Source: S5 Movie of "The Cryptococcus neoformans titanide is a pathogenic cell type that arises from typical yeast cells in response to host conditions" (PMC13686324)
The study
The authors characterise the different cell forms that the fungal pathogen C. neoformans makes in host-like conditions: typical yeast cells (5-7 µm), very large titan cells (over 10 µm) and small oval cells (2-4 µm) that they call titanides. They examine the cell wall, capsule, growth, origin, stress resistance and infectivity of titanides.

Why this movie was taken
It is part of the work on where titanides come from. Cells of strain KN99 were seeded in a microfluidic chip with single-cell traps and kept for 48 hours in titan-inducing conditions (PBS with 10% heat-inactivated serum, 37 °C, 5% CO2, flow 1 µl/min), then imaged live for about 4 hours according to the text. The single greyscale channel appears to be calcofluor white (CFW), a dye for total chitin in the cell wall, supplied in the medium. Z-stacks were taken on a wide-field DeltaVision microscope. The frame interval is not stated and no clock is visible in the frames supplied. Scale bar 10 µm.

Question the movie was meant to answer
Which cells produce daughters during imaging, and what are the size, shape, staining and later behaviour of mothers and daughters?

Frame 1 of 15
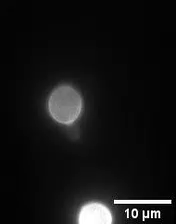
Cryptococcus grows by budding: the mother softens its wall at one site and pushes out new wall and membrane there; in other work the nucleus then moves into the bud, divides there and sends one copy back (PMC6392335), before a septum, probably chitin-rich, seals the neck. Its wall is a mesh of glucans, chitin and chitosan beneath a polysaccharide capsule, and calcofluor white presumably reports the chitin here, so the capsule goes unseen. After 48 hours in serum at 37 °C with CO2, the population can contain yeast, titan and titanide cells; the experiment asks which mothers make small daughters.

The upper cell, about 6 by 7 µm, is in the typical yeast range and far below titan size. It appears to be budding already: a dim, tapered body roughly 2 µm wide and 2.5 to 3 µm long abuts its lower pole, where the mother's wall stains most strongly. That local brightness may mark chitin at the bud neck or a scar. The daughter's faintness probably reflects young, chitin-poor wall, although lying out of focus would also dim it, and a single frame cannot prove attachment. The neighbouring cell, partly cropped and about 6 µm wide, stains to saturation, so cells of similar width differ strongly in chitin signal, perhaps through age, wall composition or loss of viability.

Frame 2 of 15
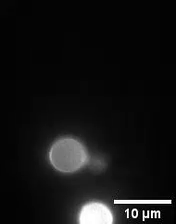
The mother carries the small cell with her as she is displaced, which strengthens the case that it is a bud held at the neck. She has moved almost 9 µm toward the saturated cell and the pair has turned by roughly 55°, yet the spacing between mother and daughter centres stays near 5 µm. Her strongly stained wall patch turned too and still faces the daughter, so it belongs to the wall at that site, probably chitin at the neck or septum. The neighbour hardly moved, so flow or loose trapping probably shifted this pair; yeast have no motility of their own. Attachment by shared capsule after septation remains possible.

The daughter now appears rounder, about 3 to 3.5 µm across, and somewhat brighter. That would fit wall growth and chitin deposition, but the blurred outline means reorientation or focus could explain it. Her apparent size is within the titanide range, though an unfinished bud would be too.

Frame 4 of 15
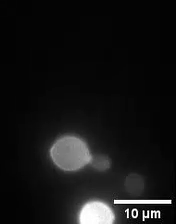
The mother keeps the same small daughter at the same pole, and the daughter shows no clear growth: she still measures about 3 µm, now with a sharper outline. The rounding and brightening noted earlier therefore more likely came from focus and orientation than from new wall. The mother's pole now tapers into a short beak that meets the daughter at a narrow waist, as expected of a bud neck seen nearer side-on. Her strongly stained patch there flares and fades as the pair tilts, which fits a disc or collar of chitin, probably septum or accumulated scar material, rather than rapid synthesis and loss. Whether the septum has closed is not visible.

A separate, slightly oval cell of about 3.7 by 4.1 µm has arrived. In frame 3 it lay on the mother's far side, close to where she herself first appeared; by frame 4 a cell of matching size and stain lies beyond the daughter, some 20 µm away. One yeast cell cannot move itself like that, so flow carried it past the pair. It sits at the upper edge of the titanide range and stains weakly, suggesting little accessible chitin. Its mother is unknown; it is not this daughter, who remains attached.

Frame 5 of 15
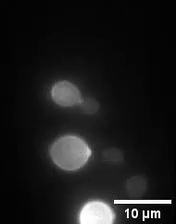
The first mother and her daughter have probably completed separation: a gap of about 2 µm now lies between them, and their centres have moved from about 6 to 7.5 µm apart. The mother keeps the pointed, strongly stained pole, so the chitin-rich neck material appears to stay with her as a bud scar, while the daughter remains weakly stained. Wall hydrolysis at the septum, helped by flow, is a likely cause, but which enzymes act is open: in other work, deleting endochitinases was reported to leave C. neoformans budding intact, while a chitinase-inhibiting compound gave incomplete separation (both discussed in PMC7483551). The daughter, about 2.9 by 4 µm and oval, has left without clear growth, within the titanide range. An unseen capsule may still occupy the gap, and replacement by a similar cell cannot be excluded.

A second pair has appeared, probably carried in by flow, near where the earlier cells entered. Its mother, about 4.5 µm wide and 6 µm long with her beak, lies at or just below the lower edge of the yeast range. Her beak touches or overlaps a dim daughter of 3 to 4 µm, so small daughters are not peculiar to the first mother.

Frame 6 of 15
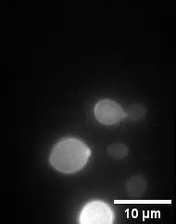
The first mother and her daughter have now separated more clearly: the gap between them has widened from about 2 to 2.7 µm and their centres lie about 8.4 µm apart, so no rigid neck joins them. The daughter shifted to one side and the mother's beak turned by about 5° the same way, so a soft link or the same flow may be acting on both. The mother still carries her pointed, strongly stained pole, which supports a chitin-rich bud scar. The daughter remains oval, about 2.8 by 3.8 µm, and weakly stained, with no clear growth since release.

The second pair behaves in the opposite way. Mother and daughter have travelled about 8 µm together and turned by roughly 25°, yet their centres stay about 5 µm apart and her beak still meets the daughter. This makes chance overlap unlikely and fits a bud held at the neck, though a shared capsule could also hold them. This beak stains less strongly than the first mother's and no more than the rest of her own wall, perhaps because less chitin has accumulated there or because it is tilted.

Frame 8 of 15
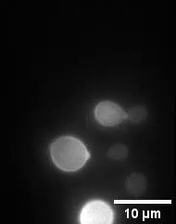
Release of the first daughter still holds, and the gap has stopped widening, at about 2.8 µm. The mother has turned by only about 10° since the last note, and the daughter's bearing has shifted a few degrees the same way, so she still lies straight off the beak. The two may be resting in weak flow, or be kept near each other by unseen capsule. The mother's beak now stands out as a small nub on a rounder body about 6.3 µm across. It is slightly less bright than before, most likely because she has tilted. A raised, chitin-rich remnant of the neck would look like this, and she has not begun a new bud there or elsewhere in view.

The second mother swung about 1 µm to one side and back while her daughter barely moved, with their centres still close to 5 µm apart. She pivots around a junction that still holds, whether neck or capsule.

None of the three small cells, about 3 to 4 µm, grows measurably or clearly buds, and all remain weakly stained.

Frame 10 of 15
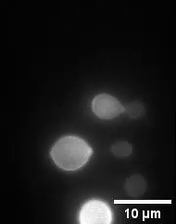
The first mother has probably rolled to a new angle rather than remodelled her wall. Her body looked nearly round with a small nub in frame 9, but now looks like a lemon, about 7.5 µm long, while her width stays near 6.5 µm, as it also did in frame 7. The rounder outline was therefore probably one view of an elongated cell. Her opposite pole tapers too, though without the strong chitin signal of the beak. It could be her own birth site or an older scar; a starting bud is possible but needs later outgrowth to support it.

Her freed daughter has shifted by about 0.8 µm, and their centres vary between roughly 8.3 and 9 µm apart. That play rules out a stiff link, but not a compliant capsule, since the daughter stays close and in line with the beak. She tapers slightly on the side facing the mother, perhaps at her birth scar.

The second pair shifts by about 1 µm with the beak still meeting the daughter: no gap has opened. The pair does measure slightly longer end to end, about 9.7 µm against 9.3 µm when it settled here, which could be early loosening of the junction or just a change in tilt. All three small cells remain weakly stained, without measurable growth or buds.

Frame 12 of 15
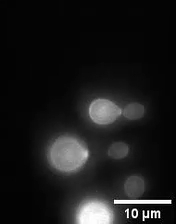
The second mother and her daughter may be starting to separate, though focus could explain the change. Her beak previously overlapped the daughter and now ends at a faint dark line, so narrow that it is barely resolved. Their centres are hardly farther apart, near 5.5 µm, and the pair realigned together. Either the septum is being cleaved, or a narrow, weakly stained neck is now seen edge-on. Only continued widening, as in the first pair, would show release.

The first mother has lost the taper at her opposite pole and looks round again with one beak. No outgrowth followed, so a starting bud there is unlikely; rolling remains the best explanation. Her beak again stains strongest, as expected of persistent scar chitin.

All three small cells look sharper and turn about 40 to 50% brighter within one frame while the first mother and the saturated cell blur, which points to a change of focal plane rather than chitin synthesis. They remain about 3 to 4 µm, without buds.

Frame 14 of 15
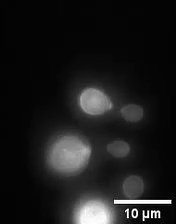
The second mother and her daughter have now parted at the wall: the thin line between them opened to about 1 µm, then to about 1.7 µm, and their centres moved from about 5.5 to 7.2 µm apart. No rigid neck can remain across that gap. Yet as the daughter shifted sideways and partly back while her mother drifted away, the beak kept pointing at her within about 5°, so a compliant capsule may still link them. Flow probably parted cells whose septum had already weakened.

The mother keeps the beak, tipped by a short band that fits a bud scar seen edge-on. The band is distinct but no brighter than the rest of her wall, unlike the first mother's beak. Her daughter, about 3.1 by 4.2 µm, carries a small, weakly stained point facing the mother, probably her birth scar. The first daughter shows a similar blunt nub, so it is more likely a birth scar than a new bud. Thus both mothers, in or just below the yeast range, retain the beak, while their roughly titanide-sized daughters leave oval and weakly stained, without measurable growth. The first mother's weaker beak signal coincides with defocus.

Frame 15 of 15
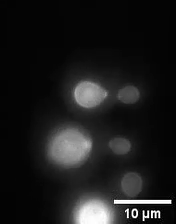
The second mother and her daughter, parted at the wall, may still be softly tethered. The daughter moved about 3 µm and her mother about 1.5 µm, yet the gap stayed near 1.8 µm and their centres near 7.3 µm apart. The pair turned by roughly 15°, and the beak turned with it, still facing the daughter. Unseen capsule spanning the gap probably links them, though flow could carry two free cells this way.

The mother keeps the banded beak tip, stained about as much as the rest of her wall, while the daughter shows only a faint spot on her blunt facing pole, as expected of a bud scar and a birth scar. The first pair remains apart by about 3 µm.

Both mothers end without a visible new bud, and the three oval, weakly stained cells remain about 3 to 4 µm without budding. The movie thus supports mothers in or just below the yeast range producing roughly titanide-sized daughters, but shows separation rather than bud initiation.

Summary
*C. neoformans* buds by pushing new wall out at one site, then closing and cutting a neck. Here two mothers, after 48 hours in titan-inducing conditions, parted from small daughters. No clock is shown; about 4 hours spread evenly over 15 frames would be 15 to 20 minutes per frame, close to the clocks in companion movies S1, S2 and S4. The first mother, about 6 µm wide, probably already held her daughter in frame 1, and a narrow waist joined them in frame 4. They were apart by frame 5 and about 3 µm apart by frame 10. A third small cell was swept past them between frames 3 and 4. The second pair, first seen in frame 5, moved as a unit until a barely resolved line appeared at the junction in frame 12. By frame 14 a gap of about 1.7 µm had opened, though a soft tether may persist. Septum hydrolysis helped by flow is a likely cause, but no enzyme was observed. Both mothers kept a beak, probably a bud scar, strongly stained only in the first. The daughters left small and weakly stained. Most displacement and brightness changes fit flow, rolling and focus.

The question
Partly answered. Two mothers, about 6 and 4.5 to 5 µm wide, the second at or below the lower edge of the yeast range, parted from oval daughters of about 3 by 4 µm, at the upper end of titanide size. Frames 4 to 6 show the first separation, frames 12 to 15 the second. The mothers stain more strongly than the daughters; only the first has a beak brighter than the rest of her wall. Afterwards no cell visibly buds, and the daughters show no clear growth. No titan cell appears, so its contribution is untested. Bud emergence was not seen: the first daughter was probably present at the start and the second pair arrived already joined. Two pairs cannot give frequencies, and size alone does not prove titanide identity.

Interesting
1. Both mothers keep a protruding beak after separation, while the daughters keep only a faint blunt point. The neck may be cut on the daughter's side, or the beak may build up over several births, since *C. neoformans* tends to bud repeatedly from one site (PMC7957021). Retention is fairly certain, the cut site is a guess. Tagged septins and wall hydrolases, with electron microscopy of the neck, would test it.

2. Cells within each pair stay spaced after the wall gap opens, about 1.8 µm in the second pair and 3 µm in the first, and each beak keeps facing its daughter. Capsule may bridge or cushion them, delaying dispersal. Confidence is low, since flow could do this. Anti-capsule antibody, an acapsular mutant and stopped flow would discriminate.

3. For the ten frames after separation, roughly 2.5 to 3 hours, the first mother starts no new bud and her daughter neither grows nor buds. In companion movie S4, a titan mother starts her next bud about 30 minutes after releasing a daughter. In S2, titanides swell for hours in rich medium before budding. Small daughters may thus need to grow before they can bud, and this mother may be arrested; starvation, dye or light could also do it. The pause is moderately certain, its cause unknown. DNA content, a cell-cycle reporter, longer imaging and a shift to rich medium would test it.

